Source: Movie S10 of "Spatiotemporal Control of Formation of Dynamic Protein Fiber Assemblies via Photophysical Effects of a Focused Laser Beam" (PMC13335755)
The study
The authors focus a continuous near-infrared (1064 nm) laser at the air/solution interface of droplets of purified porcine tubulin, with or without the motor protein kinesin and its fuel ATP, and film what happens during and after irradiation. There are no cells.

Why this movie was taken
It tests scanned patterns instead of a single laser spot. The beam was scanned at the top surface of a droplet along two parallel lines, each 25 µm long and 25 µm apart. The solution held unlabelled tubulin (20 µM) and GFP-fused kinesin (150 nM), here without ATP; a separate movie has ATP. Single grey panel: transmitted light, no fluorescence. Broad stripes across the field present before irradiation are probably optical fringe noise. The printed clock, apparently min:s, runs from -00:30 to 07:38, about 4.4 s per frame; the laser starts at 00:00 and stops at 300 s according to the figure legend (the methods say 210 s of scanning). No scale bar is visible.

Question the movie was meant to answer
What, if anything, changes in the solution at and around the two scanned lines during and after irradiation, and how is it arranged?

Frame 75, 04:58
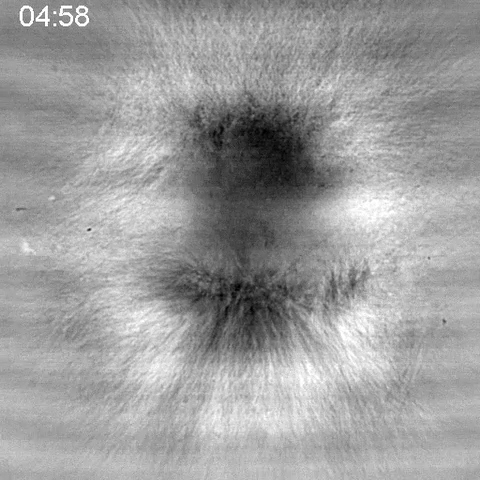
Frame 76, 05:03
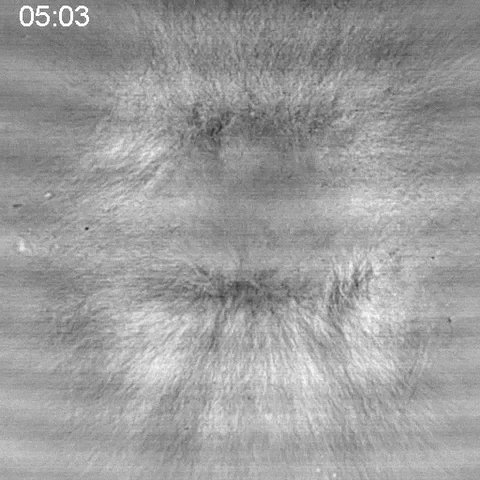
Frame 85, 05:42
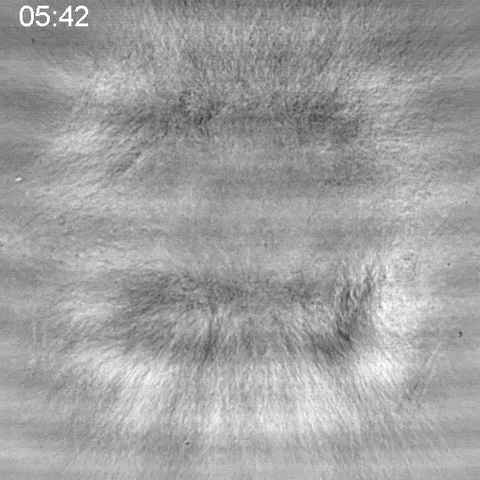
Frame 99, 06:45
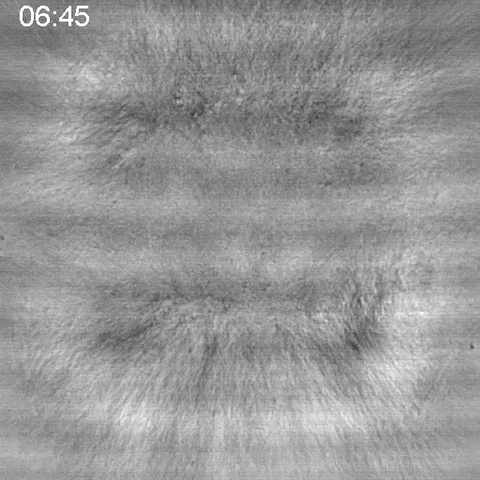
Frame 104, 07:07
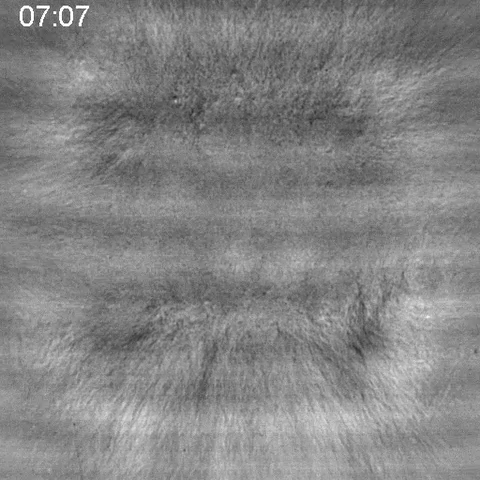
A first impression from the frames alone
Expansion after the stop is anisotropic: cores lengthen along the scan lines much more than they separate. Seen, judged by eye: at 05:03 the textured upper core is about as long as the scanned line. By 05:29 it is about a third longer, and by 07:38 well over one and a half times as long, while core spacing rises only by roughly a fifth. Inference: fibres stand perpendicular to the line, so a crowded brush should spread most easily sideways, between neighbouring fibres, and resist along the fibre direction. This would be a mechanical signature of aligned filaments and would not be expected from simple radial flow. Core ends were partly masked by shading before the stop, so part of the early lengthening may be unmasking.

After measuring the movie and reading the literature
Released microtubule mat spreads sideways between its fibres
In the one droplet measured well, switching the laser off made the microtubule mat suddenly widen between neighbouring fibres while stretching along the fibres hardly changed, although the two laser-drawn lines lengthened only a little more than they moved apart.

The cause cannot be settled with these files: there is no tracer, height or force measurement, and only one no-ATP line movie.

The beam draws two lines of microtubules whose fibres stand out like bristles. The first reader saw the cores lengthen greatly after the laser stopped while hardly separating, and proposed that a crowded brush yields sideways but resists lengthwise.

The first half fails. Following fibre texture from 05:03 to 07:38, the cores stretch by 28% and 36% along their lines while the distance between them rises by 28%. Over the whole field the strains are equal (0.248 and 0.254). The tracker recovers a synthetic 50% by 20% stretch, so it would have seen the claimed difference. Part of the visible lengthening is changing shading.

The second half does better. Measured against local fibre direction, across-fibre strain jumps from about 0.003 to 0.016 per frame when the laser stops, then fades to 0.0065 over about 25 s; strain along the fibres does not rise (match quality is lower in the first two intervals). Across exceeds along in 36 of 36 field blocks at 76-80, for vertical and horizontal fibres alike, and a synthetic isotropic stretch shows no such difference. Because the fibres point in many directions, the effect cancels in the field average. Later it is weak, 22 of 35 blocks at 100-108.

Geometry is the main rival. A slowing radial outflow mimics the effect where fibres are radial, and outflow from the lines mimics it where fibres leave the lines at right angles. Where each disagrees with the fibres, the strain follows the fibres in 12 of 13 blocks. Where both disagree, only 23 points in 4 blocks remain and the answer is inconclusive. The rim moves as fast as the interior at the stop, which suits surface flow. Flattening of a dome is also open: the single-spot aggregate swings round as a curved sheet on release.

The plus-ATP line movie shows the same sign in two windows but not the third, with poor tracking. Fluorescence and single-spot movies could not be tested.

The paper reports slight elastic deformation for single spots without ATP, then no significant change. It does not discuss post-stop motion of scanned lines; Fig. 5a shows the widened mat unmeasured, and Fig. S7 only the optics. The nearest other paper opened treats asters as deformable gels. Since aligned gels generally swell across their fibres, this is a new case of a known kind. Tracer beads and z-stacks would separate crowding, flow and flattening.

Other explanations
1. Outward surface flow or film spreading at the air interface carrying the mat. FOR: expansion of the whole tracked field, rim moving about as fast as the interior at the stop (1.83 and 1.84 px per frame), expansion already present during irradiation, isotropic on average. AGAINST: simple radial flow has the wrong sign where fibres are not radial, and simple line flow the wrong sign where fibres do not point away from the lines. A flow that combines both geometries, or that also set the fibre directions, is not excluded (23-point overlap subset inconclusive). 0.3.
2. Flattening of a domed mat after optical pressure ends. FOR: the single-spot aggregate swings round as a curved sheet on release; Fig. 3 legend notes deformation and focus shift. AGAINST: texture stays trackable across the field, and simple flattening should also lengthen projected fibres, whereas along-fibre strain does not rise. No z data. 0.15.
3. Shading loss. Explains part of the visual core lengthening, and lowers match quality in 75-77, but the effect persists to frame 85 with quality 0.85-0.91. 0.03 for the strain.
4. Tracking bias (aperture, fringes). Not reproduced by synthetic isotropic stretch. 0.02.
5. Continued microtubule growth. Would lengthen tips, not separate neighbouring texture, and does not predict a step at the stop. 0.05.

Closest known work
PMC13335755 (source, opened): same system; elastic deformation after single-spot release, no strain analysis, and no significant later change without ATP, whereas the scanned mat here expands about 25% over 2.5 min.
PMC7759381 (opened, passages only), the nearest other paper opened: frog-egg asters behave as a deformable gel that locally compresses or stretches. Same: a cohesive microtubule array that strains. Differs: motor-driven, in extract, and no along-versus-across fibre strain after release in the passages read.
PMC5615920, PMC6198040, PMC12574624, PMC11423871: openings only: contraction/expansion theory, polar versus nematic networks, anisotropic hydrogels, forces perpendicular to the spindle axis.
Left as new: the fibre-oriented step in strain at laser stop in a laser-grown microtubule mat. Swelling mainly across fibres in aligned gels is general knowledge.

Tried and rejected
Rejected: cores lengthening far more than they separate (final ratio 1.0-1.3); whole-field anisotropy (0.248 vs 0.254); pure unmasking as the source of the strain. Tracker bias tested with synthetic warps and three patch sizes. Simple radial flow and simple line flow each fail alone; their combination could not be separated (23 points). S11 and S1 unusable. Checks failed or returned nothing and were replaced. Not possible here: tracer beads, z-stacks, a replicate no-ATP droplet, other line spacings.

